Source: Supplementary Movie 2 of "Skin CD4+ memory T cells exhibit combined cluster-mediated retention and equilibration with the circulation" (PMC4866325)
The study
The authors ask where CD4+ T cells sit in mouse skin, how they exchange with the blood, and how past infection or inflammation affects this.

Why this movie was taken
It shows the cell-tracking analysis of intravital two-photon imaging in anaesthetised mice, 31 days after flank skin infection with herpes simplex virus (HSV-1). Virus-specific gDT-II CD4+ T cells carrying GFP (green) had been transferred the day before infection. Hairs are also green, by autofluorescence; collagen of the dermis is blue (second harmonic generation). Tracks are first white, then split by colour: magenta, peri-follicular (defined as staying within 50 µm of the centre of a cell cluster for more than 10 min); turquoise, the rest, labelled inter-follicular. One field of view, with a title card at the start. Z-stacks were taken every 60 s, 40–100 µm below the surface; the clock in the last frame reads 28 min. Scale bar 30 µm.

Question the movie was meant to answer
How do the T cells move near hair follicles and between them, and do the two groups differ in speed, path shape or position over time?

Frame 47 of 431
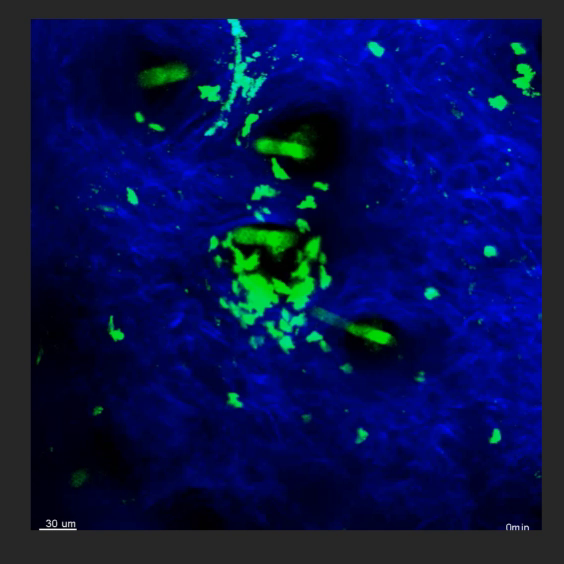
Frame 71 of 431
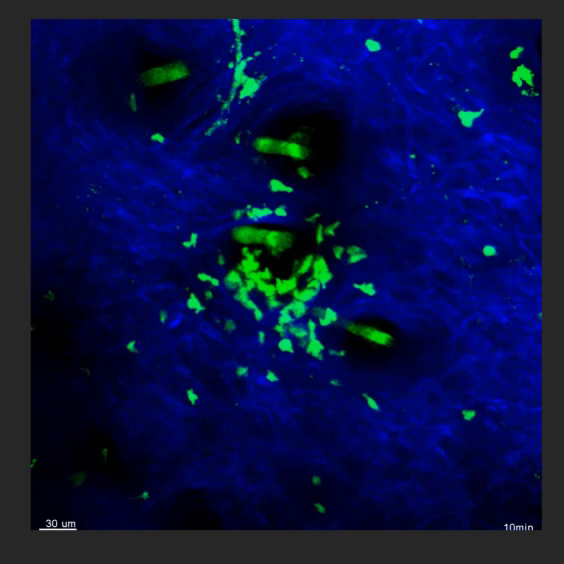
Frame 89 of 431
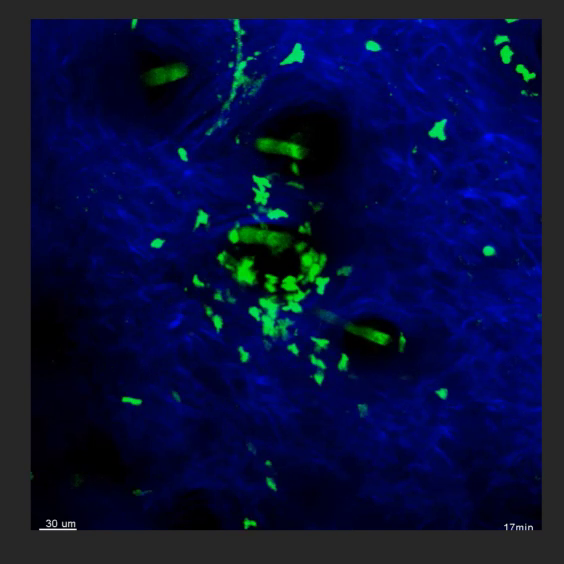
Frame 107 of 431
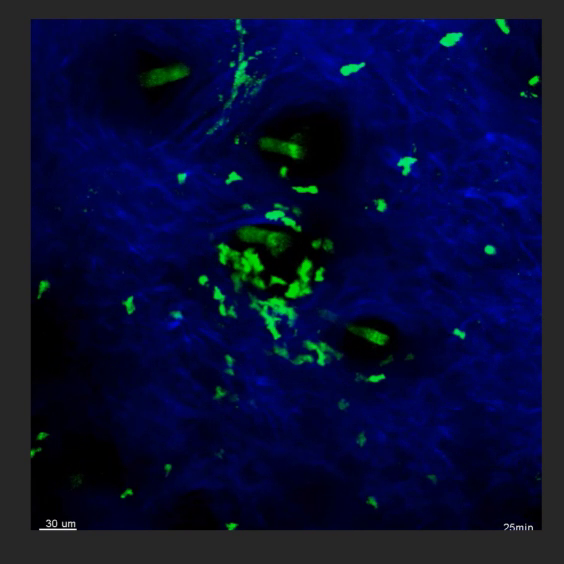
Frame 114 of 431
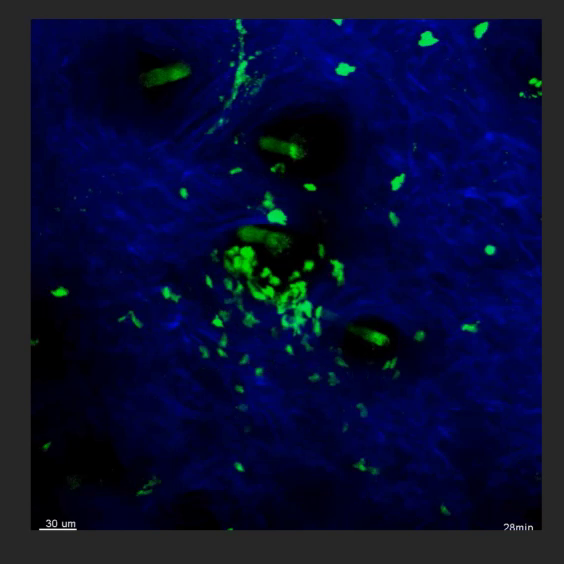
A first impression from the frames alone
One follicle out of four holds the cluster, on one side only and extending into collagen. Frames: dozens of gDT-II cells stay beside one hair for the whole 28 min, while the upper central hair, which has a similar or larger collagen-free halo, has only a few. Peri-follicular paths form a crescent over one flank and the collagen next to it. Established: antigen-presenting cells and chemokines can hold memory CD4+ clusters in other tissues. Inference: being a follicle is not enough; a focal cue such as residual viral antigen, an MHC II-bearing cell group or a local chemokine source marks this site, perhaps where virus once replicated.

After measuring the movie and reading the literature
Memory T cells crowd one hair among four
In healed herpes-infected mouse skin, a crowd of virus-specific T cells stayed at one of four visible hairs and mostly below it, a patchy pattern that the authors already describe, count and partly explain.

What cannot be tested comes first: the movies carry no marker for virus, antigen-presenting cells, chemokines, vessels or glands, and they show a projection of a thin slab. They show where T cells are, not why.

In the main movie one of four visible hairs holds a crowd of HSV-specific CD4+ T cells for the whole 28 minutes. It is the most occupied follicle in 30 of 30 time points under every threshold and rim width tried, with 6.0–8.3 times the cell area of its nearest rival, or 4.0–5.5 times per unit area with a 20 µm rim. The upper central follicle is similar in size, not larger. The crowd is biased towards the lower side, 2.7–3.3 times, in 30 of 30 time points, but cells also sit above, so "one side only" is too strong. About half of the cell area projects onto collagen. The magenta crescent is partly built in, since those tracks were picked by distance from the cluster's centre.

Supplementary Movie 1 limits the claim. Two of its three examples have one dominant hair; in the third the cluster spans neighbouring hairs. Only one of the three is clearly one-sided. Overall: a single hair in 3 of 4 fields, one-sided in 2 of 4, all chosen for having clusters.

The paper already covers this. Figure 6a,b is this field. The text says that not all follicles have clusters, that clusters always contain MHC II-bearing cells, and that T cells swarm "to one side" or go round the shaft. About a third of follicles have clusters in HSV-memory skin and about 12% in naive skin; at 35%, one in four is the commonest outcome.

The first reader's interpretation therefore splits. That being a follicle is not enough, and that chemokines help, agrees with the paper: pertussis toxin abolishes aggregation, and CCL5 blockade or CD8 depletion reduces clusters. Residual antigen is poorly supported: clusters occur in naive and DNFB-treated skin, and transferred cells aggregate without MHC II. Seeding by past replication is neither shown nor excluded; what first attracts the CCL5-producing cells is stated as unknown. Human zoster skin gives a site-level parallel only.

Equal clusters at other depths remain possible. The finding itself is ordinary and in print; what remains is an untested idea about past infection.

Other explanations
1. Residual viral antigen holds the cells. For: HSV-specific cells, infected skin has more clusters. Against: clusters in naive and DNFB-treated skin; aggregation of transferred cells in MHC II-deficient mice; cells stay fast. About 3%.
2. Past replication seeded this follicle, without lasting antigen. For: frequency is higher at the infected site than on control skin of the same mice. Against: naive clusters show infection is not needed. Neither shown nor excluded at single-follicle level. About 8%; may overlap with the best explanation.
3. Depth sampling: equal clusters at the other hairs outside 40–100 µm. For: isthmus bias, tilted hairs, projected view. Against: tissue sections also show follicles without clusters (Fig. 4d, Supplementary Fig. 2a). Cannot be tested in this projection. About 10% that it explains most of the contrast.
4. Hair autofluorescence, threshold or dimming: rejected, C is top in 30/30 under all masks, thresholds and rims.
5. Track definition: shapes the magenta crescent only; raw green shows the bias.
6. Gland, muscle or vessel sets the side: untested.

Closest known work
Nearest: PMC4866325 (source, opened): same field, patchiness, one-sidedness, APC and CCL5. What is left: only my sidedness and per-hair numbers, which are description, and the untested past-infection idea.
PMC12336041 (opened in passages): states that about 50% of trunk-skin CD4 TRM cluster with MHC II+ APC around follicles; in its own CHS-healed ear skin clusters are rare and most cells scatter with Folr2hi macrophages. Different site and trigger, no comparison between single follicles.
PMC9663441 (opened in passages): human zoster skin, T cells in dermal clusters near follicles and/or vessels; VZV-specific T cells kept at the rash site with viral DNA largely undetectable from day 90. Site-level, not follicle-level.

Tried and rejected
Automatic hair detection mistook cluster cells for hair in the main movie and merged cluster and hair in examples 2 and 3; those numbers were dropped for hand-boxed hairs and hand-drawn hair lines. Scaling thresholds by hair brightness was dropped because objects dim differently. Cluster shrinkage was set aside as confounded by dimming. One-sidedness as a general rule was rejected (2 of 4 fields). Searches on follicle chemokines, glands, IL-7/IL-15 and commensals gave no closer result.

